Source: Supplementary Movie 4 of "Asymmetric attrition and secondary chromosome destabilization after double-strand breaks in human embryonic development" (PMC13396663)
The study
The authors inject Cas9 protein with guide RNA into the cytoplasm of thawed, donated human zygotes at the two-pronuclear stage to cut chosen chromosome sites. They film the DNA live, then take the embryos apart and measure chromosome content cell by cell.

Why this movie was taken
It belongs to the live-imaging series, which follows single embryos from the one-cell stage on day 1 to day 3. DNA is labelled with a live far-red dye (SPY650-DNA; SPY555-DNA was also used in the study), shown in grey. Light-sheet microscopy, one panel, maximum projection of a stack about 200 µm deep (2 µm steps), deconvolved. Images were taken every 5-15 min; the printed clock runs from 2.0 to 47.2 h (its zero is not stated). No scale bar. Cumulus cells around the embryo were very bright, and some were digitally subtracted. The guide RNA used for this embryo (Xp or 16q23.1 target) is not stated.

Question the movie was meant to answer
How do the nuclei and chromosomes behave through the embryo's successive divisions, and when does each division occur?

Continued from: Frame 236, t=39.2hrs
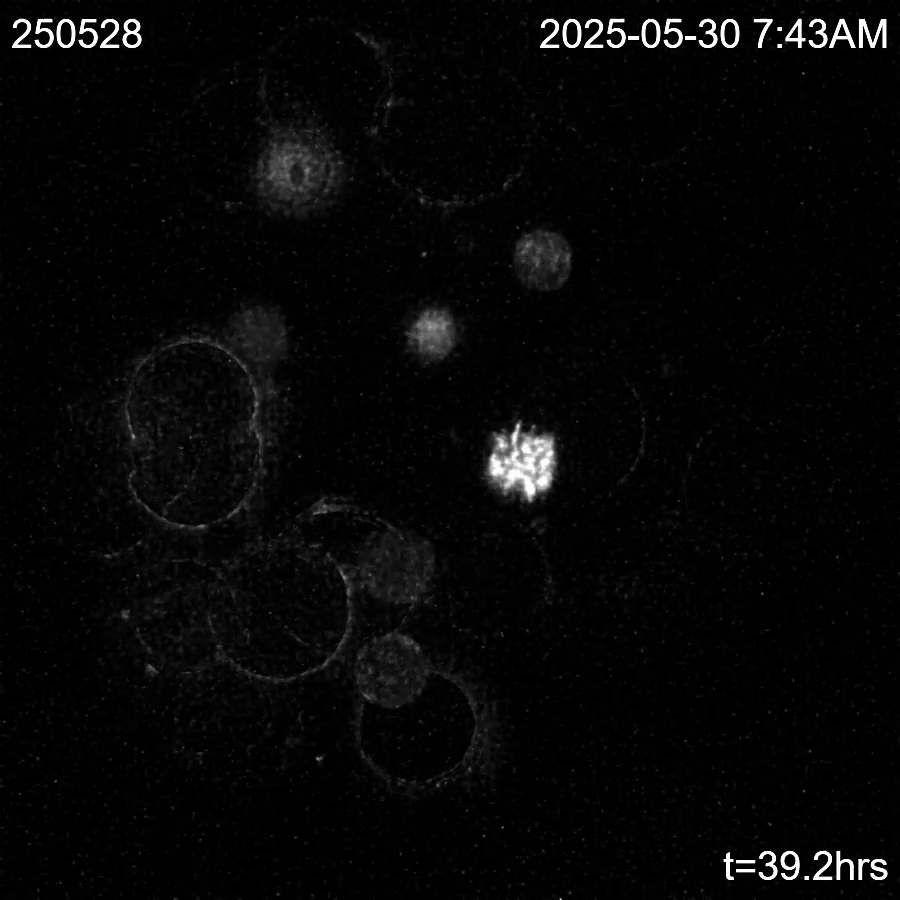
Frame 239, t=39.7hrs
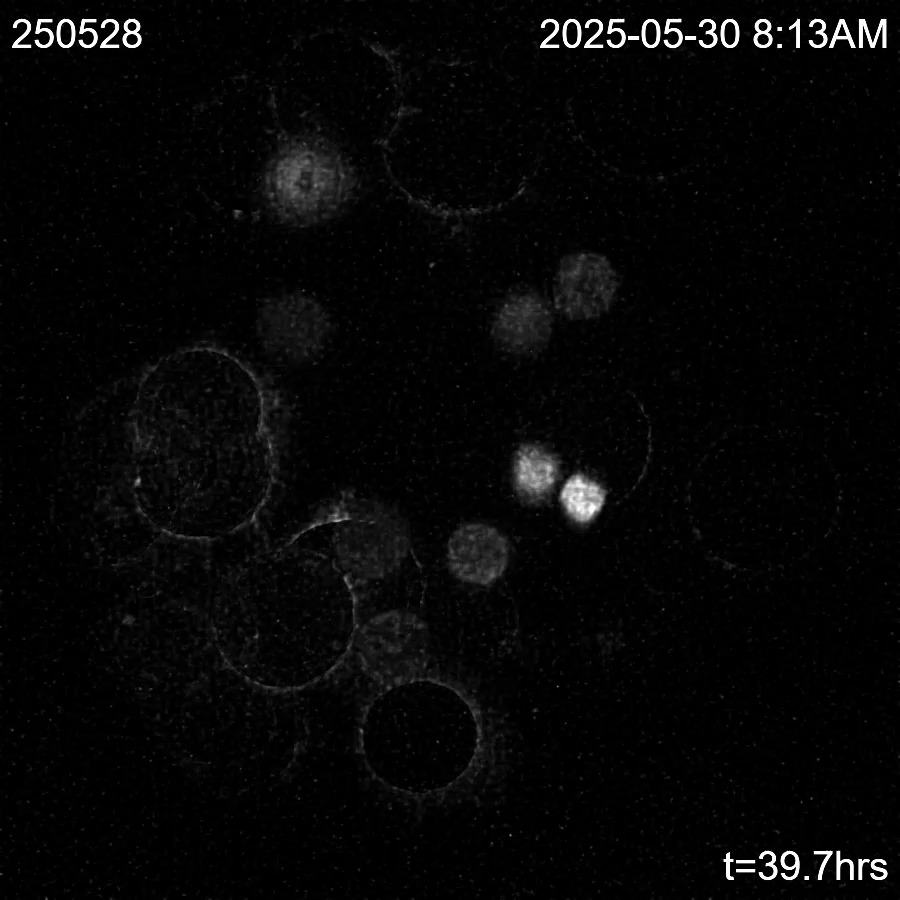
The fourth blastomere completes its delayed division, so all four third-cycle cells have segregated their DNA and the embryo now has eight sets, presumably on its way to eight cells. Its chromosomes become broader, dimmer and granular by 39.4 h, probably as anaphase begins partly along the viewing axis. They appear as two overlapping clusters at 39.6 h and separate, rounded ones at 39.7 h, without a clear bridge or laggard. Anaphase comes little more than an hour after apparent envelope breakdown, which argues against arrest, and about two hours after the first of the four cells.

The second paired blastomere's missing daughter emerges from beside these chromosomes by 39.4 h and moves away as a smooth, round nucleus, confirming masking. Its probable sister swells, pales and travels quickly toward another new nucleus, perhaps through recentring or blastomere packing. The off-spindle DNA is no longer distinguishable; a faint spot beside the fourth cell's chromosomes at 39.2 h also disappears, so its inheritance remains unknown.

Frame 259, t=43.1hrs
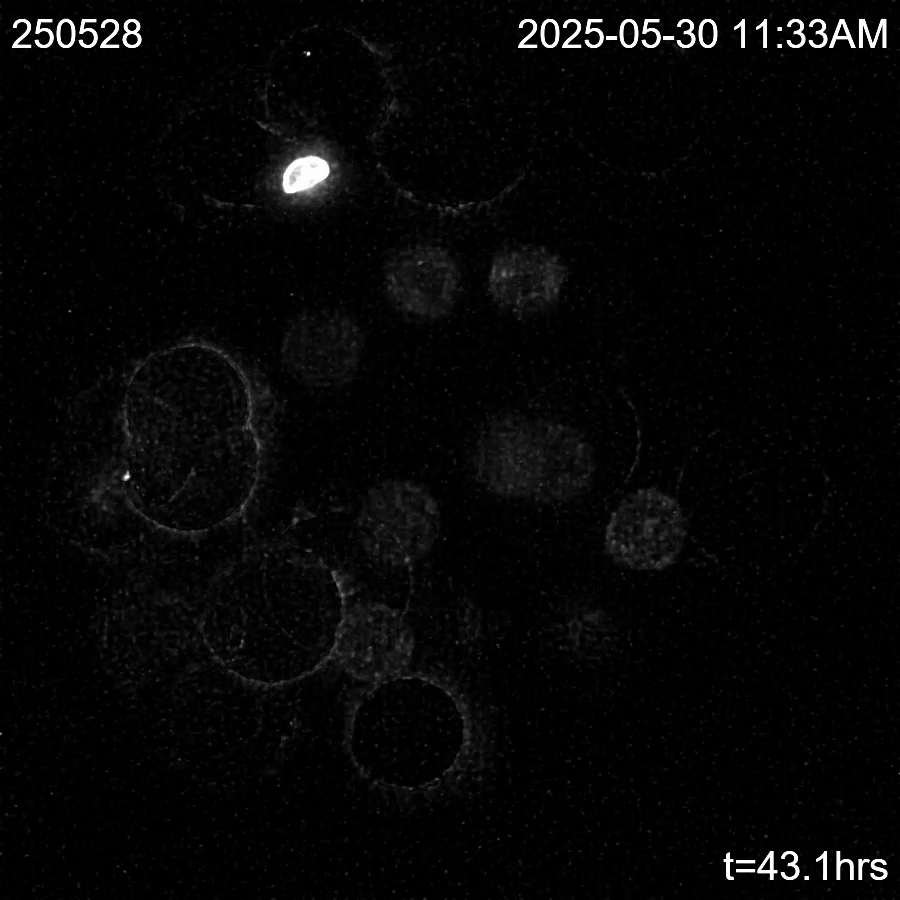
The embryo settles into interphase of its fourth cell cycle: eight nuclei are still present and none shows condensed chromosomes, so it is probably at the eight-cell stage, although the membranes are unseen. The late fourth blastomere's daughters, compact and bright at 39.7 h, are swollen and pale by 40.2 h, as expected when falling Cdk1 activity permits decondensation and nuclear import. They move roughly three times farther apart by 40.9 h, then come back partway, repeating the recentring-like motion of earlier cycles. Their delayed mitosis therefore did not prevent nuclear re-formation.

Nuclei also change neighbours. Two, probably from different paired blastomeres, overlap in projection at 40.2–40.9 h, then separate by 43.1 h. One of the fourth cell's daughters is meanwhile joined by a second-blastomere nucleus that travels to overlap it from 41.9 h. Blastomere packing at different depths explains this better than fusion or binucleation.

No micronucleus is evident, but the off-spindle DNA could be hidden or too faint, so segregation cannot be called error-free.

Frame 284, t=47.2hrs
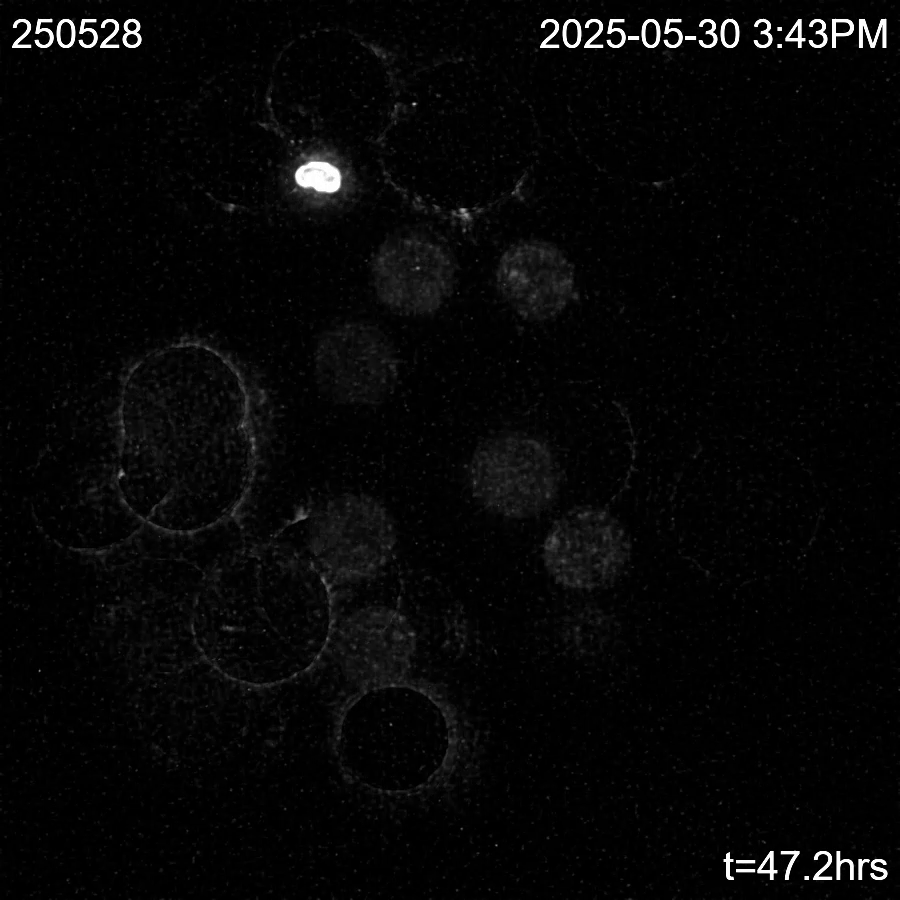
The embryo ends the recording still in interphase of its fourth cell cycle, about 7.5 to 10 hours after its third-cycle anaphases. Earlier divisions came roughly 14–17 hours apart, so the absence of a fourth mitosis does not indicate arrest. The nuclei stay round and diffuse with no resolved threads, and several enlarge slightly, probably through continued import and, unseen here, DNA replication.

Only seven outlines can be separated at 47.2 h, but this is unlikely to mean nuclear loss. The long-overlapping pair merges into one disc at 44.4 h, reappears as two at 46.6 h beside a brighter neighbour, then again shows only one. That reversibility fits nuclei passing at different depths and argues against fusion. The uppermost two approach by 44.4 h, then separate, probably as blastomeres repack.

No clear micronucleus appears; a bright speck near the cumulus nucleus is transient. The off-spindle DNA's fate, and any Cas9 origin, therefore need the single-cell chromosome analysis.

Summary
Starting as one cell, this human embryo runs three rounds of interphase, mitosis and nuclear rebuilding. In each mitosis, chromosomes condense, gather on an unseen spindle and separate, presumably when APC/C triggers cohesin cleavage. As Cdk1 activity falls, chromatin decondenses and nuclei swell. Maternal stores are known to support much of this early programme. Pronuclei were never identified. The zygote's chromosomes part at 7.7–7.9 h, and both daughter nuclei are in interphase by 11.4 h, one with a probable small accessory nucleus beside it. One blastomere condenses visibly by 17.0–19.0 h but keeps its nuclear outline until 20.9–21.1 h. Its sister condenses later, has already lost its nucleus by 20.8 h, takes most of the accessory DNA into its main set, and shows separated sets by 22.4 h; the leader follows by 22.6 h. Four nuclei remain in interphase until 35.9–36.1 h, when the first two break down. The third division is staggered: the embryo holds interphase, prometaphase, metaphase-like and anaphase chromatin together at 38.4 h, and has eight chromosome sets by 39.7 h. Nuclei re-form, and none has re-entered mitosis by 47.2 h. Cas9 cutting cannot be read from this dye.

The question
The movie answers division timing clearly, but chromosome behaviour only partly. Anaphase occurs at 7.7–7.9 h, by about 22.4 and 22.6 h in the two blastomeres, and at roughly 37.4, 38.2, 38.6–38.9 and 39.2–39.6 h in the four. Cycles therefore last about 14–17 h. Main chromosome sets separate without an obvious bridge, and nuclei re-form each time. Small DNA bodies lie outside the main sets of one blastomere at 20.8–22.3 h and beside both of its daughters from 34.2 h to about 38.7 h. Their fate is unknown. Membranes are unlabelled, so cytokinesis is inferred. Projection leaves only seven separable nuclei at 47.2 h. The study's control embryo (Supplementary Movie 6) also has a two-cell blastomere with extra nuclei that join one spindle, and its third anaphases spread from about 35 to 41 h. Neither the accessory nucleus nor the stagger can therefore be attributed to Cas9 here.

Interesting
1. Small DNA bodies appear beside both daughters of the blastomere that carried the accessory nucleus and fragment. One leaves its nucleus's edge before mitosis, shows two foci and drifts away from the plate. They could be acentric fragments with separating sister copies, or inherited micronuclei. I am fairly sure they fail to congress and come from this lineage, but unsure of a Cas9 origin. Live centromere and membrane labels, a locus probe and single-cell sequencing could test this, against uncut embryos.

2. The blastomere that condensed first in the second mitosis lost its nucleus and separated its chromosomes last, and its daughters then divided first and last, about two hours apart. Its delay lay in prophase rather than after envelope breakdown. Unequal inheritance of damage or cell-cycle regulators could explain this. The timing is fairly secure, the cause speculative. Lineage-resolved Cdk1 and damage reporters, plus checkpoint inhibition, would help.

3. Newborn sister or neighbouring nuclei separate, then move partway back after each division. Dynein-based recentring could place the next spindle, but blastomere packing could look similar. I am confident of the movement, not its mechanism. Membrane-referenced 3D tracking with brief dynein or microtubule inhibition would separate the two.

